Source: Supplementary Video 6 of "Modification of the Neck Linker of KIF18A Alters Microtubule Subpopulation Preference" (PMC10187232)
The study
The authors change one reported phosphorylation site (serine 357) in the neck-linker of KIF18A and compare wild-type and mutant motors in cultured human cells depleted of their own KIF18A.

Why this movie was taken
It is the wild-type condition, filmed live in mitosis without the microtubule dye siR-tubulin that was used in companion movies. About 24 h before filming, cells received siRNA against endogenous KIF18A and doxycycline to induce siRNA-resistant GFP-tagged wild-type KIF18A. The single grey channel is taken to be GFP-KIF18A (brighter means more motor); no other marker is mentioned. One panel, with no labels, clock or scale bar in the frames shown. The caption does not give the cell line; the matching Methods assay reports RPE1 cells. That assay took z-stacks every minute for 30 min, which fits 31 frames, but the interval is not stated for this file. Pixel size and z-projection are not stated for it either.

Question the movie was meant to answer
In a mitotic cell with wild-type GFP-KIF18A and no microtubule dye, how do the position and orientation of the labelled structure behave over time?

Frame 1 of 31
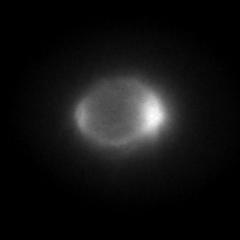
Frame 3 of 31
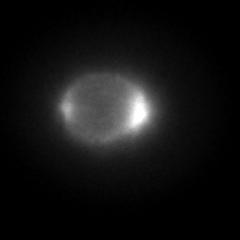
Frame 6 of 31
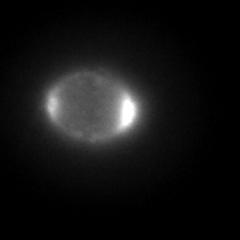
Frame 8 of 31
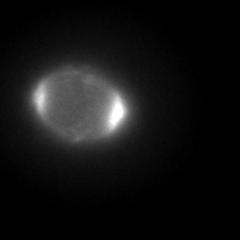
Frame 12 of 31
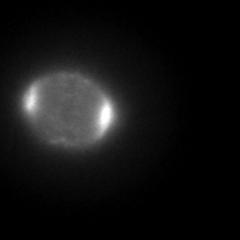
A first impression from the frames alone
Wild-type KIF18A stays mostly at the two spindle ends right up to chromosome separation. Seen: the caps are by far the brightest structures until frame 19, the equator carries only small weak foci, and two continuous bands beside a plate never form. Even at frame 20, when the cleft opens, the caps outshine the foci. Known: KIF18A is plus-end directed and is expected at kinetochore-fibre tips in metaphase. Inference: the caps are poles, and this cell divides with much of its motor poorly walked out, held back by pole-side retention, excess expression, immature fibres or inhibitory phosphorylation. If so, full equatorial banding is not needed for anaphase entry. This also matters for the study, because pole retention might otherwise be read as a mutant trait.

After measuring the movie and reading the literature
KIF18A motor stays bright at spindle poles
In one dividing cell the normal KIF18A motor stayed brightest at the two spindle ends until the chromosomes separated, a metaphase pattern already visible in the same paper's pictures of fixed RPE1 cells carrying the normal motor, although one other filmed cell did the opposite.

The tests this claim most needs were not possible: no pole, kinetochore or tubulin marker, no expression level and no z-stack for this cell, and the splice and foci-contrast scripts were refused at the call limit. The count is also against generality. Of two wild-type cells followed to anaphase, caps stay brighter than the equator in one, this one.

In this cell GFP-tagged wild-type KIF18A is brightest in two caps at the spindle ends, with weak equatorial foci, until the chromosomes part. Background-corrected cap peaks are about three times the equatorial mean at frames 19 and 20. Total light is flat and clipping ends by frame 16, so neither bleaching nor saturation makes the pattern. The left cap begins faint and brightens over the first 14 frames. The outer quarters hold 40-47% of the motor, not most of it. Faint humps beside the midline do appear at frames 19-20, and the right cap's lead shrinks before anaphase.

The siR-tubulin wild-type cell has weaker caps, then forms two clear rows before anaphase, while its tubulin ratio stays near 2. The taxol wild-type cell starts with caps and ends with bright foci. Three of three phosphomimetic movies lack caps, so polar motor would not be mistaken for that mutant's trait.

The source figures remove most of the novelty. Wild-type RPE1 metaphases show bright ends in all five figures viewed that include them: 1b, 6b, 8c, S1d and S3a, the last two with pole markers. Figure 2a shows the opposite cell. The text calls wild type canonical plus-end accumulation. Figures 3, 4, 5, 7 and S2 were not viewed.

The caps are therefore most likely ordinary for this line. Raised expression, about 2.6 times control by eye, is a plausible cause but untested. Against it, equally expressed phosphomimetic motor lacks caps and overexpressed full-length motor goes to plus ends in HeLa. Microtubule density surely adds something. Inhibitors or raised Cdk1 activity also put KIF18A near poles, but neither was used here. A stabilising effect of the dye is possible and undecidable from one cell each.

That anaphase can begin without strong bands is seen in this cell; that bands are unnecessary is not shown, since weak foci are present and no dose was varied. The paper already suggests little motor may suffice for alignment. What remains new is a single-cell time course.

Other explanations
1. Microtubule density at poles: likely contributes (about 40% as a major contributor). In media-4 the tubulin cap/equator ratio stays about 1.9-2.1 while GFP falls from 1.9-2.1 to about 1.0; here GFP is about 3. No tubulin in this cell, so not tested here. 
2. Dye effect: siR-tubulin is taxane-derived (established knowledge) and may drive motor to plus ends in media-4. For: after taxol in media-1, foci overtake caps by frame 11 (0.60-0.63); the text states taxol enhances plus-end accumulation. Against: one dye cell vs one dye-free cell, unmatched expression; media-1's ratio is not a steady fall (left 0.84 at frame 2, 1.57 at frame 7), so focus or rotation also affects it (about 20%). 
3. Focus or projection dims equatorial bands: methods give 21 slices at 0.25 um but no projection for this file. Cannot create the caps; may weaken bands (about 20%, partial; untested). 
4. Partly inhibited or phosphorylated motor: polar KIF18A follows inhibition or raised Cdk1 activity, but no such treatment here (about 10%; untested). 
5. Mislabelled S357D file: 3 of 3 S357D movies lack caps and show streaks off the poles; under 3%.

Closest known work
Nearest: PMC10187232 (source, opened): same line and pattern pictured in fixed WT RPE1 metaphase. Left as new: only the time course to anaphase, in one cell. 
PMC10896213 (passages opened): S284 mutants and KIF18A inhibitors move KIF18A to poles, including GFP-KIF18A RPE1 cells with SiR-tubulin, explained by poleward flux. Same place, different cause; untreated (DMSO) fixed cells, RPE1 included, are plus-end enriched, which goes against caps being normal for endogenous motor. 
PMC11602486 (passages opened): in HeLa, Wee1 loss or Cdk1-AF leaves Kif18A around poles; different cause. 
PMC3213134 (passages opened): overexpressed full-length GFP-Kif18A goes to plus ends in HeLa, which goes against excess alone; the C-terminal tail fragment accumulates at poles. 
PMC11549086 (passages opened): only reference-list hits. 
PMC6337737 (abstract only). PMC10881168, the published version: not available.

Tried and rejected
Bleaching rejected (total flat to frame 20). Saturation rejected as the cause (it lowers ratios and is absent from frame 16). Mislabelled mutant rejected. 'Pole retention might be read as a mutant trait' rejected for S357D: caps in 3 of 3 WT movies and 0 of 3 S357D movies opened. 'Mostly at the ends' rejected (40-47%). Raised expression as a sufficient cause not kept (S357D in RPE1 and full-length motor in HeLa go against it). The unsubtracted ratio was replaced by the background-corrected one; both are reported. Splice and foci-contrast tests were refused at the call limit.

